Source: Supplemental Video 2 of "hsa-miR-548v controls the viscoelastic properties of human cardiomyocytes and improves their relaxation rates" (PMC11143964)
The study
The authors transfect a library of 2,565 human microRNA mimics into cardiomyocytes made from human induced pluripotent stem cells, film their beating, and measure contraction and relaxation velocities to look for regulators of relaxation.

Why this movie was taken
It is cited with Video 1 to illustrate the screen's motion analysis. Commercial cardiomyocytes (iCell Cardiomyocytes²) form beating monolayers in 384-well plates. In the screen, each well was filmed 72 h after transfection in bright field at 37°C, for 10 s at 37 images per second (500 × 500 pixels), then analysed by optical vector flow. The single panel appears to be that computed output: a false-colour map, not fluorescence, probably of local motion magnitude, with blue low and red high (no colour key). Unsure: which microRNA or control this well received, and whether the file keeps the original frame rate (286 frames, 448 × 448 pixels). No clock or scale bar is visible in the frames supplied.

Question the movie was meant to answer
Where and when does the cell layer move, and how does the amount of motion change over time?

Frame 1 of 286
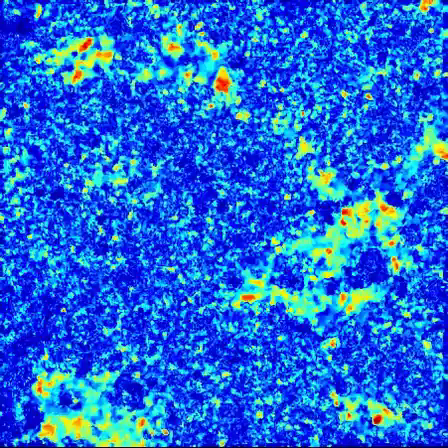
These iPSC-derived cardiomyocytes form a spontaneously beating monolayer. In such cells generally, L-type calcium current triggers release from the sarcoplasmic reticulum through ryanodine receptors, and myosin pulls on actin; relaxation follows as SERCA and the sodium-calcium exchanger remove calcium (PMC4586503), cross-bridges detach, and titin and stretched neighbours restore cell length. The screen asks which microRNAs, by repressing transcripts for such machinery over 72 h, speed or slow that return. The bright-field companion movie shows this same well, and the cells tracked in it indicate that the map follows how far each site is displaced from its resting position, not how fast it moves. Contraction should therefore raise the signal, a held contraction keep it high, and relaxation lower it.

At this moment the layer lies close to its resting position: most cells give only fine, uncorrelated speckle, probably noise in the flow estimate. The few patches of high values, including a branched one around quiet pockets, lie over nearly featureless stretches of the bright-field picture, so they are probably gaps or very flat cells where displacement cannot be estimated reliably. Many of the quiet pockets hold dark, rounded bodies, probably dead or loosely attached cells, that stay put.

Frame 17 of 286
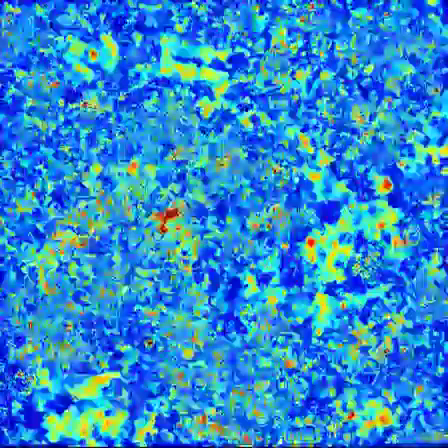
The monolayer starts to contract. Its cells stay at their resting position through frame 15, begin to shift at frame 16, and by frame 17 have covered about half of the displacement now under way, most strongly in a compact cluster left of centre. At about 30 images per second, the rate that matches this file to its bright-field companion if that keeps 37, the onset follows at least 0.5 s of rest. Displacement this abrupt over so many cells fits an action potential spreading through gap junctions and triggering calcium release, although neither is imaged. The response is uneven, perhaps because the cells differ in activation time, sarcomere alignment or anchorage, and because some are carried by neighbours. The sheet shows no clear starting site.

The patches over featureless areas persist through the quiet period and do not step up with the contraction, which fits flow-estimate error rather than early-starting cells.

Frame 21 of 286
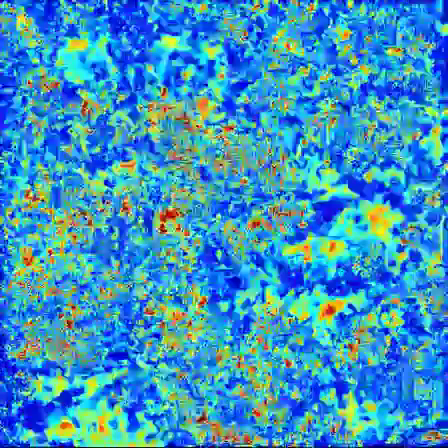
The monolayer reaches peak shortening. Displacement spreads through the left half, lower centre and above the centre by frame 18 and is greatest, averaged over the field, at frame 20, about 0.15 s after the first movement (at about 30 images per second). The cluster left of centre is already near its greatest displacement at frames 17–19, while cells at the far left are still being carried further. Myosin is probably holding sarcomeres short while cytosolic calcium is high, so sites now stay displaced rather than keep moving. The cells show no clear travelling front, and this stagger may reflect local force, anchorage or pull from neighbours rather than conduction. A clump of rounded bodies at the upper left corner is also displaced, so the contracting cells probably tug it along.

The older patches at the right and lower left keep changing shape without a step at beat onset, as expected if they are low-texture areas where flow estimates wander.

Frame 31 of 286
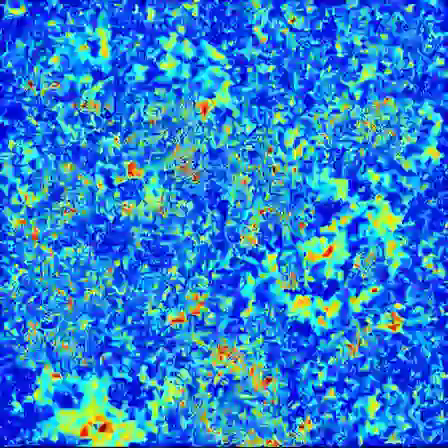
The beating cells relax, first slowly and now fast. After the peak at frame 20, average displacement falls gradually to frame 30, then drops by frame 31 to about half its peak height. The cluster left of centre begins to return by frame 22, and the rounded clump at the upper left corner is back near rest by frame 24. The site below the cluster, cells above the centre and lower-centre cells instead stay displaced until about frame 31: they hold their shortened position, or are held there by neighbours, while others already lengthen. This slow decline followed by a fast return suggests that some cross-bridges stay attached while calcium falls through SERCA and sodium-calcium exchange, and that the layer then recoils once force is lost. A compression refresh coincides with frame 31, so the speed of this single drop is uncertain.

The right and lower-left patches keep reshaping as the rest quiets, again suggesting that their signal is not driven by the beat.

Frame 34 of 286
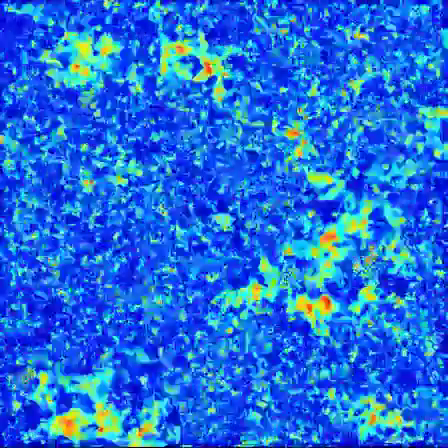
The beating cells complete their relaxation and return to their resting position. Displacement falls steeply between frames 30 and 33; lower-centre cells, displaced longest, pass half-way back about frame 34, one to three frames after the others. By frame 34 less than a tenth of the peak displacement remains across the beating areas. Because the return continues over several frames, it is a real movement and not just a compression refresh. From first movement to near rest the beat takes about 18 frames, roughly 0.6 s at about 30 images per second: about 0.15 s of shortening, 0.3 s of slow partial return, and 0.15 s of rapid final return. Calcium has presumably fallen enough for most cross-bridges to detach, with titin and neighbouring cells pulling sarcomeres back to length.

Patches at the right, lower left and top remain active while the beating areas go quiet, which again argues against beat-driven motion there.

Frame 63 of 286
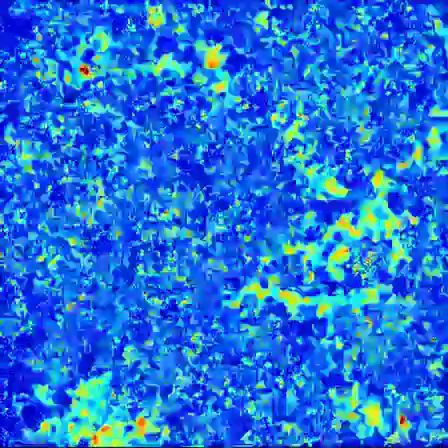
The beating cells stay in diastole, back at their resting position. For about 0.9 s after frame 34 (at about 30 images per second) the areas displaced during the beat show only speckle, with no second displacement that would indicate an aftercontraction. Calcium is presumably low and most cross-bridges detached. In iPSC-derived cardiomyocytes generally, low inward-rectifier current and funny current allow slow depolarisation (PMC6990378), and spontaneous calcium release drives depolarising sodium-calcium exchange (PMC4586503), bringing on the next spontaneous beat; none of that is visible here. At frame 63 the beating areas rise slightly but clearly above their resting flicker, while frame 62 was still at rest, so the first cells are probably just starting to shorten.

The right, top and lower-left patches flicker and reshape without leaving their sites. They match featureless areas in the bright-field companion, so flow-estimate error in gaps or very flat cells explains them better than drifting material.

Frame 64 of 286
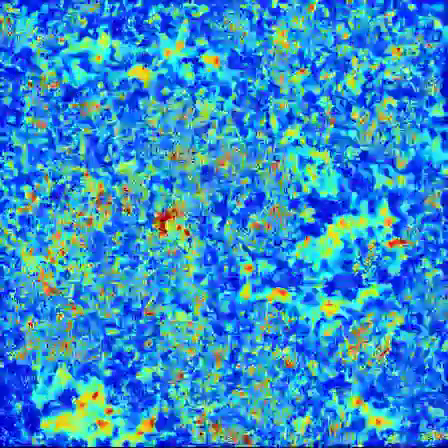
The monolayer contracts for the second time. Within one frame (about 34 ms at about 30 images per second) the left half, lower centre and sites below the right-hand patch are displaced by roughly two-thirds of the full beat amplitude. Myosin is presumably shortening sarcomeres as an action potential triggers calcium release. In other iPSC-derived cardiomyocyte layers, conduction runs at about 9–23 cm/s (PMC7844414, PMC7511828), fast enough to cross a small field within a frame, so a travelling front could be missed here.

The cluster left of centre again leads, reaching its greatest displacement within a frame or two, as at frames 17–19. This repeat favours a lasting local property, such as strong force, aligned sarcomeres or loose anchorage, over chance. Onsets about 47 frames apart imply a cycle near 1.6 s, or roughly 38 beats per minute.

The right, top and lower-left patches reshape without a comparable jump, still consistent with noise unrelated to the beat.

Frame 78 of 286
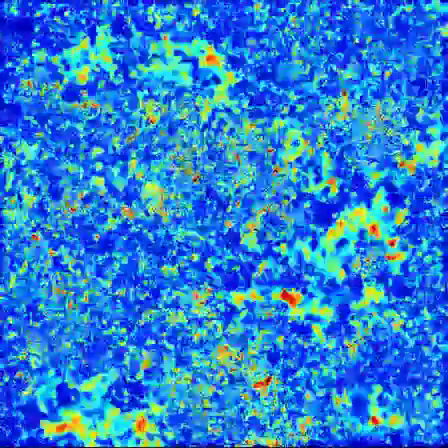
The beating cells complete shortening and most of their second relaxation. Displacement peaks about frame 67, roughly 0.13 s after onset at about 30 images per second, then declines slowly to about 76 before the final return begins. Shortening therefore takes a few frames, whereas relaxation takes several times longer. The cluster left of centre starts back by about frame 68, and the rounded clump at the upper left corner is near rest by 72. The site below the cluster is carried to its furthest position only by about 73 and is held there to about 76, and lower-centre cells stay displaced through 77.

This sequence resembles the first beat, so the stagger probably reflects lasting differences between cells. The late sites may relax more slowly as calcium is cleared and cross-bridges detach, or be stretched further as their neighbours lengthen. The steep fall begins at the same phase as in the first beat, about 14 frames after first movement, which makes a chance compression refresh unlikely.

The right, top and lower-left patches persist, as before.

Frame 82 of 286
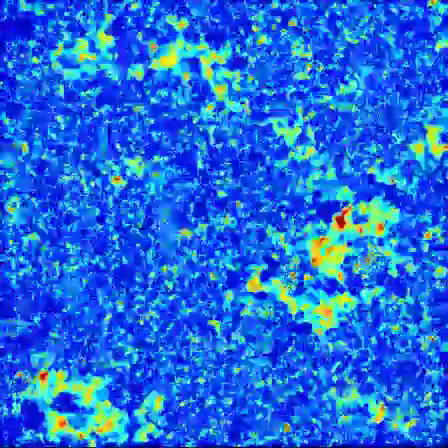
The beating cells finish their second relaxation and return to diastole. The last displaced cells, at the centre and lower centre, swing back between frames 78 and 81, and the beating areas then show little beyond speckle at frame 82. The lower-centre cells are again among the last to return, so their prolonged displacement is probably a local property, such as slower relaxation or pull from recoiling neighbours.

From first movement to near rest the beat takes about 18 frames (0.6 s at about 30 images per second), and the layer stays beyond half its peak displacement for 13–14 frames (about 0.45 s), the same as in the first beat. This suggests that calcium removal and cross-bridge detachment take similar times from beat to beat, although neither is imaged. A slow last few per cent of re-lengthening could still hide in the speckle.

The right, top and lower-left patches keep reshaping through this quiet, still independent of the beat.

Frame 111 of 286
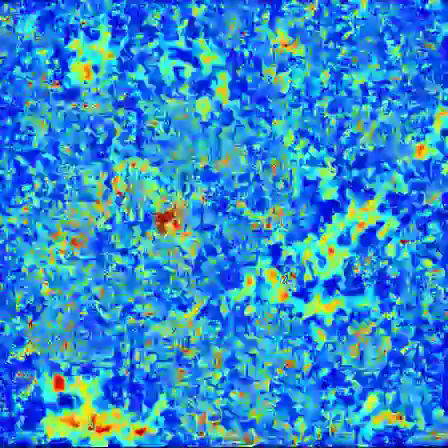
The monolayer starts its third beat after another full diastole. The beating areas show only speckle through frame 109, begin to shift at frame 110 and are about two-thirds of the way to peak displacement by frame 111, across the left half, the lower centre and below the right-hand patch. The cluster left of centre again leads, a third repeat that strengthens the case for a lasting local property.

Measured at half of peak displacement, this onset falls 47 frames after the second (about 1.6 s at about 30 images per second), as the second did after the first. Such regularity fits steady pacemaking depolarisation in some of these cells, spreading through gap junctions, although no voltage is imaged and no starting site can be identified. The cells rest for about 0.9 s without a visible extra contraction, giving no sign of aftercontractions; very weak ones could hide in speckle.

The right, top and lower-left patches again persist through diastole.

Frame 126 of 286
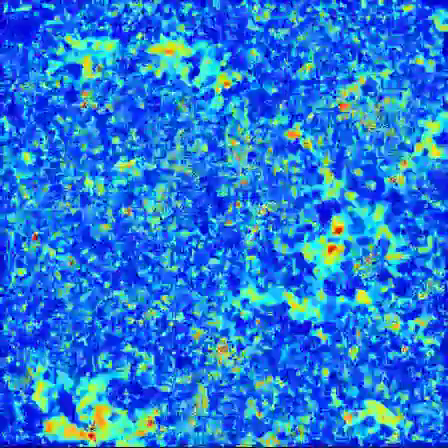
The beating cells reach peak shortening and carry out most of their third relaxation. Displacement is greatest about frame 114, some 0.13 s after onset at about 30 images per second, and declines slowly until the fast return begins about 123. The cluster left of centre starts back by 115 and the rounded clump at the upper left corner is near rest by 117, while the site below the cluster reaches its furthest position about 120 and is held to about 124, as in the second beat. Such a repeatable order suggests that cells keep their own mechanical timing: early sites shorten forcefully and lengthen soon, while late ones may relax more slowly as calcium is removed and cross-bridges detach, or be held by their neighbours.

By frame 126 only a fraction of the displacement remains, including at lower centre, again among the last to return. The steep fall from 123 recurs at the same phase of each beat and does not coincide with a compression refresh, so it is genuine late relaxation.

The right, top and lower-left patches persist.

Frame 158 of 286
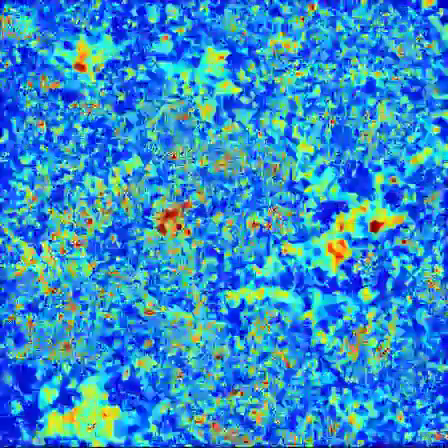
The monolayer finishes its third relaxation, rests, and begins a fourth beat. The displacement left at frame 126 is almost gone by 128. The speckle in the beating areas then sinks slightly further until about 134, hinting at a slow tail of re-lengthening as the last cross-bridges detach, though this is close to noise level. These cells then stay at rest through 155, with no visible aftercontraction.

A slight shift at frame 156 grows to about half of the peak displacement by 157, and by frame 158 cells across the left half, above the centre and at lower centre are well displaced. The cluster left of centre again leads, a fourth repeat that fits stable local mechanics. Onset falls 46.6 frames after the third (about 1.6 s at about 30 images per second), fitting steady pacemaking, presumably by slow diastolic depolarisation.

The right, top and lower-left patches persist throughout. They stay strong as the layer starts to beat, so frame-by-frame display rescaling is an unlikely explanation for them.

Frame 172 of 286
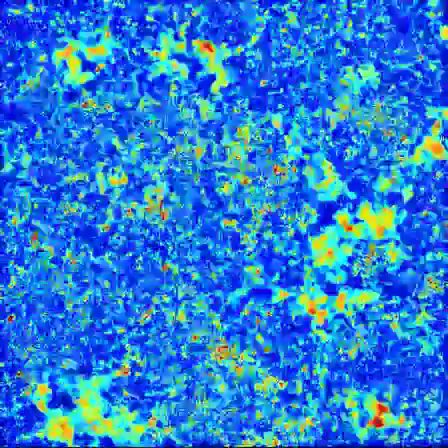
The beating cells reach peak shortening and carry out most of their fourth relaxation. Displacement peaks at frame 160 across the left half, above the centre and into lower centre, then declines slowly until about 170. The cluster left of centre is half-way back by about 165, while the site below it is carried furthest about 165 and held to 171. The bottom of the layer returns by about 167, earlier than the far left (171) and lower centre (174). Neighbouring cells therefore lengthen at different times, perhaps because calcium clearance, cross-bridge detachment or elastic load differs locally. The rounded clump at the upper left corner springs back first, near rest by 166.

The steep fall at 171–172 comes 47 frames after the previous one, matching the beat cycle and confirming fast late relaxation. Weak displacement lingers at lower centre, as before.

The persistent patches remain, and one at lower right strengthens as the layer quiets, so its signal is probably not driven by the beat either.

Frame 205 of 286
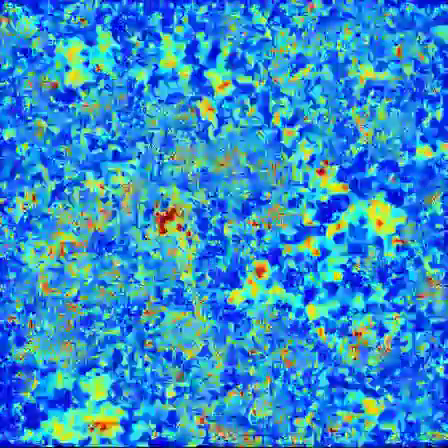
The monolayer completes its fourth relaxation, rests through another diastole and starts a fifth beat. The displacement left at lower centre at frame 172 is gone by 177, and the beating cells show only speckle through 203, with no visible aftercontraction. At 204 they shift abruptly, to about a third of peak displacement averaged over the beating areas, and by 205 to about half, across the left half, above the centre, at lower centre and below the right-hand patch; the cluster left of centre again leads.

Onsets from the first beat to this one are 46.6–47.0 frames apart (about 1.6 s, or 38 beats per minute, at about 30 images per second). This regularity fits steady pacemaking, presumably from slow diastolic depolarisation that reaches threshold at similar intervals.

The right and lower-left patches reshape throughout diastole. Pockets within and beside them stay nearly still at 205 while the cells around them contract. Many of these pockets hold dark rounded bodies in the bright-field companion, so these areas probably lack well-coupled contracting cells.

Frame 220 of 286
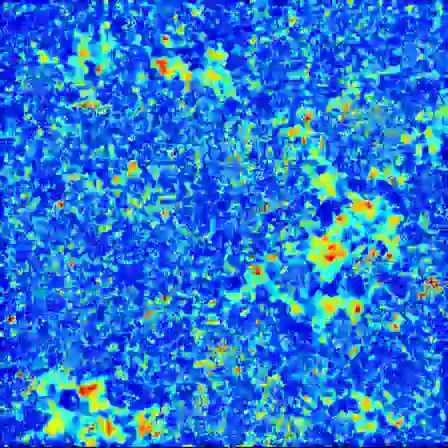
The beating cells reach peak shortening and carry out most of their fifth relaxation. Displacement peaks at frame 208, about 0.15 s after the first movement at about 30 images per second, through the left half, above the centre and into lower centre, then declines slowly until about 217. The cluster left of centre starts back by 209 and is half-way by 213, whereas the site below it is carried furthest by 213 and held to about 218. This order recurs in every beat so far, so it probably reflects fixed local differences in force, anchorage or relaxation rate. Late sites may relax more slowly as calcium is cleared and cross-bridges detach, or be held by neighbours.

By 220 the left half and the area above centre are close to rest, and weak displacement lingers at lower centre, as before. The steep fall between 217 and 220 comes 47–48 frames after the last, so relaxation timing is steady from beat to beat.

The right, top and lower-left patches persist.

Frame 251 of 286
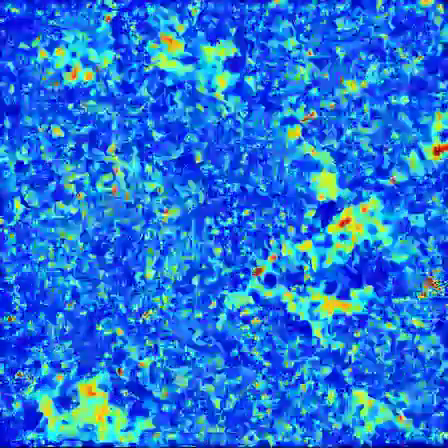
The monolayer completes its fifth relaxation and spends nearly all of this interval in diastole. The weak lower-centre displacement left at frame 220 is gone by 225, and the beating cells stay at rest, showing only speckle, through 250, again with no visible aftercontraction. Calcium has presumably been returned to the sarcoplasmic reticulum or extruded, while pacemaking currents slowly depolarise the cells.

By frame 251 the left half starts to shift again: weak, scattered displacement appears there and left of centre, small but clearly above the resting flicker. From earlier onsets, the sixth beat is due at about frames 251–252, and a similarly slight rise at frame 63 came one frame before the strong displacement of the second beat. This is therefore probably the first shortening, before much displacement has built up.

The right, top and lower-left patches keep reshaping in place throughout diastole, still unrelated to the beat.

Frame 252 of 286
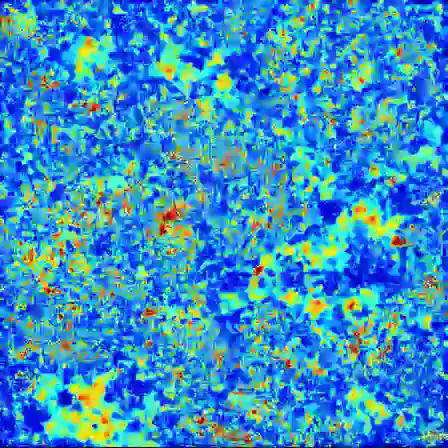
The monolayer contracts for the sixth time. Within one frame (about 34 ms at about 30 images per second) the left half, the area above the centre and sites below the right-hand patch are displaced by roughly two-thirds of the full amplitude, following the slight shift at frame 251. The cluster left of centre again leads. An action potential has presumably triggered calcium release, and myosin is shortening sarcomeres. Such near-simultaneous onset fits strong gap-junction coupling, but the frame interval is too coarse to show where excitation began. In other iPSC-derived sheets, contraction can start at several sites although excitation spreads from one (PMC7511828).

The second and sixth onsets, each caught at the same phase between consecutive frames, lie 188 frames apart: four cycles averaging 47 frames (about 1.6 s, 38 beats per minute). The pacemaking cells therefore keep a steady rhythm.

Pockets within the right and lower-left patches stay nearly still, again suggesting poorly coupled or cell-poor sites.

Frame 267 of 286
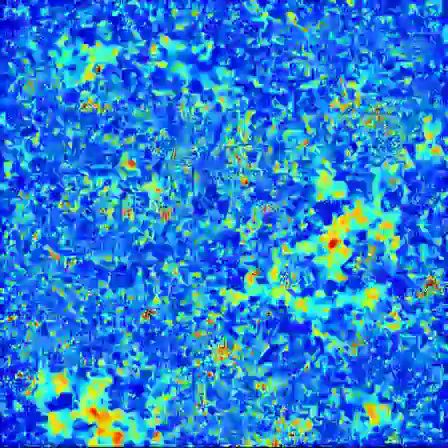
The beating cells reach peak shortening and carry out most of their sixth relaxation. Displacement peaks at frame 255 through the left half, above the centre and into lower centre, about 0.13 s after frame 251 at about 30 images per second, then falls slowly over the next ten or so frames. Calcium release and myosin attachment presumably drive the quick rise, while slower calcium clearance and cross-bridge detachment stretch out the decline.

The cluster left of centre starts back by 256, but holds part of its displacement until the layer's final return at about 265–268. Such a two-step return recurs in each beat, so this cluster probably lengthens partly by itself and is then carried home by its neighbours. The rounded clump at the upper left corner springs back sooner, by about 257. The site below the cluster is displaced furthest about 260, and lower-centre cells again finish last. The layer passes half-way back about 47 frames after the fifth beat's return, so relaxation timing stays steady.

The right and lower-left patches remain strong as the layer quiets, again unrelated to the beat.

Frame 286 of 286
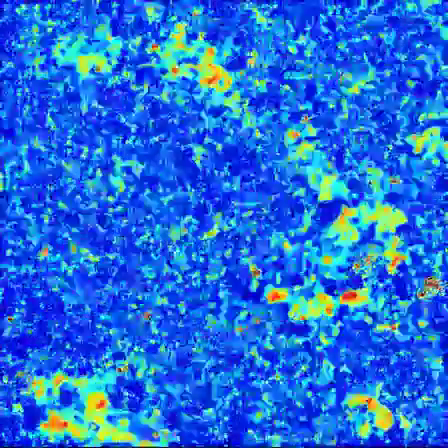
The monolayer completes its sixth relaxation and stays in diastole to the end of the movie. The displacement left at lower centre at frame 267 is nearly gone by 270, about 19 frames after first movement, and the beating cells then show only speckle, with no visible aftercontraction. The seventh beat, due near frame 299, falls outside the recording.

Over six similar beats, these cells are displaced for roughly 0.6 s of each 1.6 s cycle at about 30 images per second, and beyond half of the peak for 13–14.5 frames (about 0.45–0.5 s) every time. Presumably, pacemaking and calcium removal by SERCA and sodium-calcium exchange stay steady throughout. Without a control well, no microRNA effect on relaxation can be judged.

The right, top and lower-left patches keep reshaping in diastole. One site above the right patch flares at 283 and is gone a frame later without involving the beating cells, so it is probably flow-estimate error. Such sites would add a non-beat baseline to a whole-field average.

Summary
These iPSC-derived cardiomyocytes form a spontaneously beating, probably well-coupled monolayer. From other work, each beat starts when pacemaking cells depolarise and an action potential spreads through gap junctions. Calcium release then drives myosin, and calcium removal, cross-bridge detachment and elastic recoil restore cell length (PMC4586503). This movie shows only mechanics. Cells tracked in the bright-field companion, which shows the same well, indicate that the map follows how far each site is displaced from rest, not its speed.

The layer beats six times, with first movement at about frames 16, 63, 110, 156, 204 and 251. Onsets are 46.6–47.4 frames apart. The companion has 1.25 times as many frames per beat; if it keeps 37 images per second, this file runs at about 30, and the cycle is 1.6 s, or 38 beats per minute. Each beat rises to peak displacement in about 0.15 s, returns slowly for about 0.3 s, then returns fast over about 0.15 s, and the cells rest for about 1 s. No extra contraction is visible. Separate patches flicker throughout, unrelated to the beat.

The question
The movie answers this largely. Beat-linked displacement involves the left half, above the centre, lower centre, below the right-hand patch, and a rounded clump at the upper left corner. It rises abruptly (63–64, 109–112, 251–252), peaks 4–5 frames after first movement (20, 67, 114, 160, 208, 255), declines slowly for about ten frames, falls steeply (30–33, 76–80, 123–127, 171–174, 217–221, 265–269), and is absent in diastole.

Because the signal is displacement, its rise is contraction and its fall is relaxation, so the two can be told apart for the layer, with contraction the faster. A site's displacement also includes pull from neighbours. Starting sites are not resolved, and the missing colour key prevents absolute distances. Without the well's identity or a control, no microRNA effect can be judged.

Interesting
1. Cells keep a repeatable mechanical order: the cluster left of centre is displaced first and starts back early, whereas the site below it and lower-centre cells stay displaced longest. Local force, anchorage, calcium removal or pull from neighbours could explain this. The order is certain, its cause is not. Simultaneous calcium imaging and signed displacement vectors, followed by sarcomere staining, could separate these.

2. The patches that signal through diastole, including the branched one at the right, match the most featureless parts of the bright-field picture, and many of their still pockets hold dark rounded bodies. They are probably cell-free gaps or very flat cells in which flow cannot be estimated. This is likely, but whether any cells lie there is unknown. Troponin and nuclear staining, and flow analysis after stopping contraction with blebbistatin, would test it.

3. Relaxation has two phases: a slow partial return, then a fast one starting about 0.45 s after onset. Some cells may lengthen early while others still hold force, or force may fall below a threshold at which the sheet recoils. The timing recurs in all six beats; the cause is a guess. Faster uncompressed imaging with calcium would distinguish these.

